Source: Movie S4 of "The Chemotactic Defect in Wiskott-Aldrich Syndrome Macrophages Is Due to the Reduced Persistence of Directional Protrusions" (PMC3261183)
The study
The authors ask what Wiskott-Aldrich syndrome protein (WASp), which promotes actin polymerization, does when mouse macrophages respond to the chemoattractant CSF-1. They compare normal cells with WASp-deficient cells.

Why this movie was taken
It is the wild-type control for primary cells, paired with a movie of WASp-/- cells. It shows bone marrow-derived macrophages from wild-type mice, deprived of CSF-1 overnight, then exposed to a micropipette filled with 10 nM CSF-1 that flows out under slight pressure. Single panel, transmitted light (20x phase objective), greyscale, no fluorescent marker. By the methods, images were taken every 5 s for 6 min, with about 1 min of baseline before the pipette was inserted; the 72 frames fit this. No clock, scale bar or labels are seen in the two frames supplied, and the pipette is not marked; its position and exact time of entry are not given for this movie.

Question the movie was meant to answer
Do wild-type macrophages change shape when a local CSF-1 source is introduced, and if so where, when and for how long?

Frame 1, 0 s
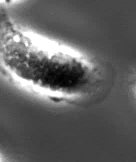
This bone marrow-derived macrophage is already polarized but looks quiet at its edge, as expected for a cell deprived of CSF-1 overnight. Its thick, elongated body, packed with organelles and steep enough to throw bright phase halos along both flanks, tapers into a thin, fan-shaped lamella at one end with a smooth, faint margin. The lamella shows no thick, phase-dark folds that would indicate strong ruffling; one small dark fold or projection sits along a flank. Round, phase-bright vesicles, probably macropinosomes or other endocytic compartments, cluster at the opposite end. Parts of neighbouring cells lie at the edges of the field.

In macrophages generally, CSF-1 binds its receptor tyrosine kinase, CSF-1R, and signals through PI3K and the GTPases Rac and Cdc42. Cdc42 helps open autoinhibited WASp, which activates Arp2/3 to nucleate branched actin that pushes the membrane outward. Starvation lowers this activity and lets receptors accumulate at the surface, priming the cell.

The pipette will test whether a local CSF-1 source makes this wild-type cell protrude, and on which side. By the methods this should be baseline, so the existing lamella is probably pre-existing polarity rather than a response; a single frame cannot show whether it is advancing.

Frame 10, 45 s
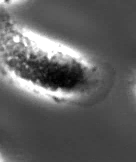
The macrophage holds its starved, resting shape through most of the expected baseline. Its lamella margin stays smooth and almost in place over 45 s, with no clear net advance, so actin assembly at this edge is probably low or balanced by retrograde flow and disassembly. This supports the earlier reading that the lamella is pre-existing polarity, not a response to CSF-1.

The cell is not inert. Its small flank fold gradually thins and changes shape, and a compact dark spot sharpens at the lamella base by about 20 s and persists; it could be a minor membrane fold or an organelle. Granules in the body shift only locally, as expected from cytoskeletal transport and jostling, while the large bright vesicle at the opposite end stays put. Small dark specks along the flanks late in the interval may be fine surface folds, but a slight focus change could also reveal them. This gives a quiet reference for judging any later protrusion.

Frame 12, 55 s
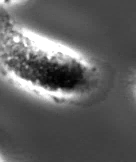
The macrophage stays in its starved, resting state, with no protrusion or new ruffle anywhere along its visible edge. The lamella margin keeps both its position and its contrast against the medium, varying no more than it did earlier in the baseline, so there is no sign that the edge is thickening, flattening or moving ahead of the stimulus. The flank fold changes shape a little, the dark spot at the lamella base persists, and the vesicles at the opposite end barely move, consistent with the slow membrane and organelle remodelling already seen.

This is probably the end of the baseline. Nothing yet suggests a burst of Arp2/3-driven actin assembly, so CSF-1 either has not reached the cell or has not yet produced a visible response. In macrophages generally, ruffling can follow CSF-1 within tens of seconds to a few minutes, so the coming frames are the informative ones.

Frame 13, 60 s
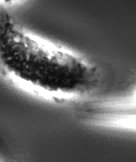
The macrophage has probably just met its CSF-1 source, but has not yet visibly responded. A tapered, streaked bright structure absent at 55 s now reaches in beside the lamella, on the flank bearing the small fold. Its sudden appearance, at the expected insertion time, fits the micropipette; a cell protrusion would have to grow from a cell margin, and this is far too large for 5 s.

The cell body, flank fold, dark spot at the lamella base and large vesicle all hold their places. The rear of the body looks darker and the lamella margin is harder to trace, but the pipette disturbs phase contrast, so neither should be read as contraction or retraction.

A protein the size of CSF-1 diffuses several micrometres in about a second, so CSF-1R on the near side is probably already binding ligand. Receptor signalling, WASp activation and Arp2/3-driven assembly must still build up. If the cell senses direction, protrusion should start on the lamella side facing the tip.

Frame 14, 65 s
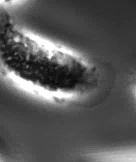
The macrophage still shows no visible response. Now that the presumed pipette has shifted away from its flank, the lamella can be traced again as a smooth, thin arc with no thick phase-dark ruffle or local bulge. The flank fold, the dark spot at the lamella base and the large vesicle also hold their places. This supports reading the blurred margin at 60 s as optical disturbance rather than retraction.

The streaked bright structure now lies about one and a half lamella-widths from the nearest cell margin, still on the flank-fold side, so the pipette is probably still being positioned. My 60 s prediction of where protrusion should start is therefore provisional, because the direction of the gradient is not yet settled.

CSF-1R may already have bound some ligand during the close pass, but this movie cannot show that. Five seconds is short for receptor signalling, WASp activation and Arp2/3-driven assembly to push membrane visibly, so the still margin does not mean the cell is unresponsive.

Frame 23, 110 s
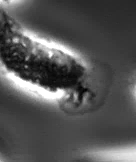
The macrophage now responds, protruding and ruffling on the side of its lamella facing the presumed pipette, as provisionally predicted. Small dark folds appear at the lamella base near the flank fold by 80 s, about 20 s after the pipette came into view. By 90 s a thin new lobe bulges out there, taking over the site of the flank fold. By 110 s its margin has advanced further toward the pipette, and the folds have thickened into branching, phase-dark ruffles.

The adjoining lamella margin on the pipette side also begins to move outward, though less than the lobe, while the far margin draws in slightly and the dark spot at the lamella base fades. The cell is therefore redirecting its edge rather than ruffling all round, while the body stays put.

Underneath, CSF-1R signalling is probably activating Rac, Cdc42 and WASp locally, driving Arp2/3-dependent actin assembly. The timing and direction favour a CSF-1 response, but flow or mechanical disturbance from the pipette is not excluded, and WASp's role needs the knockout comparison.

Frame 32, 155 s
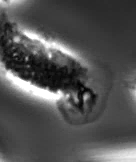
The macrophage keeps building its protrusion toward the presumed pipette, so the response is sustained rather than a brief ruffle. The lobe's margin advances fairly steadily over these 45 s, by roughly a third of a lamella-width, and the adjoining lamella margin now moves outward with it, while the far lamella margin stays almost in place. Growth therefore remains confined to the side facing the pipette but is not limited to the lobe, and local Arp2/3-driven assembly is probably still outpacing retrograde flow and disassembly there.

Behind that margin, the phase-dark ruffles lengthen, thicken and curve into a loop around a brighter patch. The loop could be an early macropinocytic cup, since CSF-1 given to starved macrophages induces marginal ruffles that often close into circular cups (PMC4310286), but no closure or internalized vesicle is visible.

Granular cytoplasm at the body's front edges slightly into the lamella by 150–155 s, perhaps the first sign of contents following the protrusion. The body has not clearly translocated. Continued growth makes a passing mechanical disturbance less likely, although steady flow from the pipette remains possible.

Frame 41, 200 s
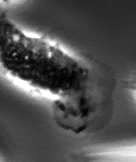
The macrophage's front now divides its behaviour: the lobe stops advancing and ruffles, while the lamella beside it keeps pushing toward the presumed pipette. The lobe holds its earlier pace until about 180 s, then nearly stalls. From 180 s its smooth margin sharpens into a pointed, phase-dark ridge that is strongest at 200 s. Actin assembly probably continues there, but with more membrane lifting or folding back and less moving forward.

The adjoining lamella shows no such pause. Its pipette-facing margin advances by about 0.4 lamella-widths over these 45 s, more than the lobe does, and fills out into a broad, smooth sheet. The stall is therefore local to the lobe, not a general loss of response.

The earlier looped ruffle breaks down. Its bright centre fades and its outer arm is lost by 200 s, leaving dark patches behind the margin, while another fold thickens where the lobe meets the flank. A faint arc-shaped fold also shows along the flank farther back. Because no distinct vesicle remains, my suggestion of a macropinocytic cup is not supported; the ruffle may simply have flattened.

The granular body and large vesicle hold their places, so the slight forward shift of cytoplasm did not develop into translocation.

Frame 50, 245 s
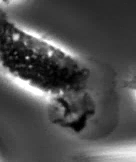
The macrophage keeps spreading and ruffling side by side: its thin lamella goes on advancing while the thick ruffle on the lobe builds without moving forward. The smooth lamella margin moves toward the presumed pipette by about another third of a lamella-width, little slower than before, and passes the level of the ruffle's pointed tip, which slips back very slightly. From about 235 s a faint, thin sheet margin can also be traced just outside the ruffle, running from the lobe's flank to the lamella. The lobe widens along the flank too, where the bright halo shortens, probably because that edge is flattening.

Among the folds, an upright bar behind the ruffle holds until about 220 s, then spreads and sends out a side arm. By 240 s it has joined the thickening ruffle as one dark mass beside a faint, rounded veil. Arp2/3-driven assembly is probably raising membrane sheets that fold over the lamella. Bright pockets between folds could be cups, but no closure is visible.

The granular body stays put, so the response, about 185 s after the pipette appeared, is still front remodelling without translocation. Its persistence fits continuing CSF-1R signalling.

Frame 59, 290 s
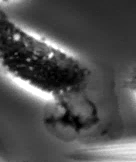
The macrophage is still remodelling its front about 230 s after the pipette appeared, with fresh membrane now clearly extending beyond the ruffles. The thin sheet already forming outside the thick folds moves steadily outward from the start of this interval and rounds up into a distinct veil by about 275–290 s. The nearby lamella corner also keeps its pace toward the presumed pipette until about 280 s, when it reaches the pipette's bright image and can no longer be followed; a small dark fold appears there at 275–280 s. The far lamella margin barely moves, so extension remains biased toward the source. Arp2/3-driven assembly is probably feeding these new sheets.

The older ruffle spreads out rather than growing, and its edge slips slightly back toward the body. Its compact mass thins as the separate bar behind it joins it by about 270 s, while a diffuse fold opposite sharpens into a curved wall. Together they make a broad basin, still open toward the body. It could be a macropinocytic cup, but I see no closure or new vesicle.

The flank halo brightens again beside the lobe, weakening my earlier suggestion of lasting flattening there. The body still has not translocated.

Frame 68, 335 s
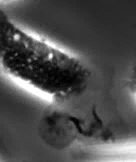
The macrophage keeps its front active about 275 s after the pipette appeared, with the veil growing into a broad, rounded lobe. Its margin advances steadily outward and toward the pipette while its interior darkens, suggesting a thicker or more overlapping sheet. Arp2/3-driven assembly probably sustains this. A bleb is less likely, since blebs usually inflate within seconds.

The older ruffles reorganize behind it. The arm reaching back to the flank disappears by about 310 s, and the compact mass thins into a sinuous fold that curves around the lobe's rear by 320 s. With its flank-side wall gone, the earlier basin opens rather than closes, so it does not support macropinocytic uptake. Meanwhile the small fold at the lamella corner grows into a broad, ragged ruffle, making a second active site near the pipette.

A little vesicle-bearing cytoplasm bulges toward the lobe's base by 330 s, but the large vesicle stays put, so the cell still has not translocated.

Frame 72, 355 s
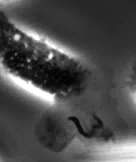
The macrophage is still extending and ruffling as the recording ends, about 295 s after the pipette appeared. Its lobe margin creeps outward and broadens, mainly on the side away from the ruffles, while dark material at the lobe's rear spreads into its interior. The sheet is probably thickening or folding as Arp2/3-driven assembly continues.

The ruffles consolidate more than they advance. The fold's arm over the lobe's rear disappears by about 345 s; the remaining sinuous fold thickens and joins the neighbouring ruffle more firmly, while that ruffle's upright arm shortens. No cup closes. The vesicle-bearing bulge at the lobe's base becomes less distinct, so it did not begin translocation, and the large vesicle has not moved.

Overall, this wild-type cell responded within about 20 s, mostly on its pipette-facing front, and remained active until the end. This fits a sustained CSF-1 response, but full duration, ligand specificity and WASp dependence cannot be judged from this movie alone.

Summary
A starved macrophage keeps its actin edge quiet until a growth factor such as CSF-1 stimulates it. In macrophages generally, CSF-1R signals through PI3K, Rac and Cdc42; Cdc42 helps open WASp, and Arp2/3 builds branched actin that pushes out membrane.

This cell was polarized but quiet from 0 to 55 s, with a smooth, nearly stationary lamella. The presumed pipette appeared at 60 s and was then repositioned about one and a half lamella-widths away. Small folds formed at the lamella base by 80 s and a new lobe by 90 s, on the flank facing the source. The lobe advanced until about 180 s, then stalled as its edge thickened into a ruffle. The adjoining lamella kept advancing toward the pipette without a pause until about 280 s, when it reached the pipette's image and ruffled. From about 240 s a fresh sheet also extended beyond the lobe's ruffles, growing into a broad lobe by 335 s. Protrusion and ruffling continued to 355 s, while the body and large rear vesicle stayed nearly in place. No macropinocytic cup was seen to close.

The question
Yes: this wild-type macrophage changes shape after the source arrives, mostly on its pipette-facing front. The 0 s frame shows the quiet lamella, 60 s the pipette's entry before any response, and 155 s the directed lobe with ruffles; 245 and 355 s show continued remodelling. The response began within about 20–30 s and lasted at least until recording ended, about 295 s after entry. Wild-type bone marrow-derived macrophages elsewhere also spread within 5 min of CSF-1 (PMC3562318).

The movie answers where and when fairly clearly, but how long only partly, because the response outlasts the recording. It follows one cell, without a buffer-filled pipette, so it cannot prove that CSF-1, rather than flow, was the trigger, nor show WASp's role. In the paired WASp-/- movie a cell was already extending a lobe before its pipette entered; the lobe grew until about 170 s and drew back after about 240 s, so that comparison needs more cells with quiet baselines.

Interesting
1. The lobe grew from the flank beside the existing lamella while the far margin at first drew in slightly, recovering by about 180 s. A new front may briefly compete with the old one for actin regulators or membrane tension. The redirection is clear; its cause is a guess. Moving the pipette around cells expressing Rac or PI3K-product biosensors would test it.

2. The front remodelled for nearly five minutes without clear body translocation. Protrusion may precede firm adhesion or rear contraction, or the recording may be too short. I am fairly confident of the observation. Longer movies with paxillin and myosin II markers could separate these.

3. Advance stopped and turned to ruffling in the lobe while the lamella beside it kept advancing, and a new sheet later grew past the stalled ruffle. Such local stalling could reflect failed adhesion there, or a changing gradient, since the pipette itself drifted toward the cell by about a third of a lamella-width. The side-by-side difference is clear; its cause is not. Kymographs from many cells, with labelled actin and adhesions and a fluorescent tracer in the pipette, would test it.

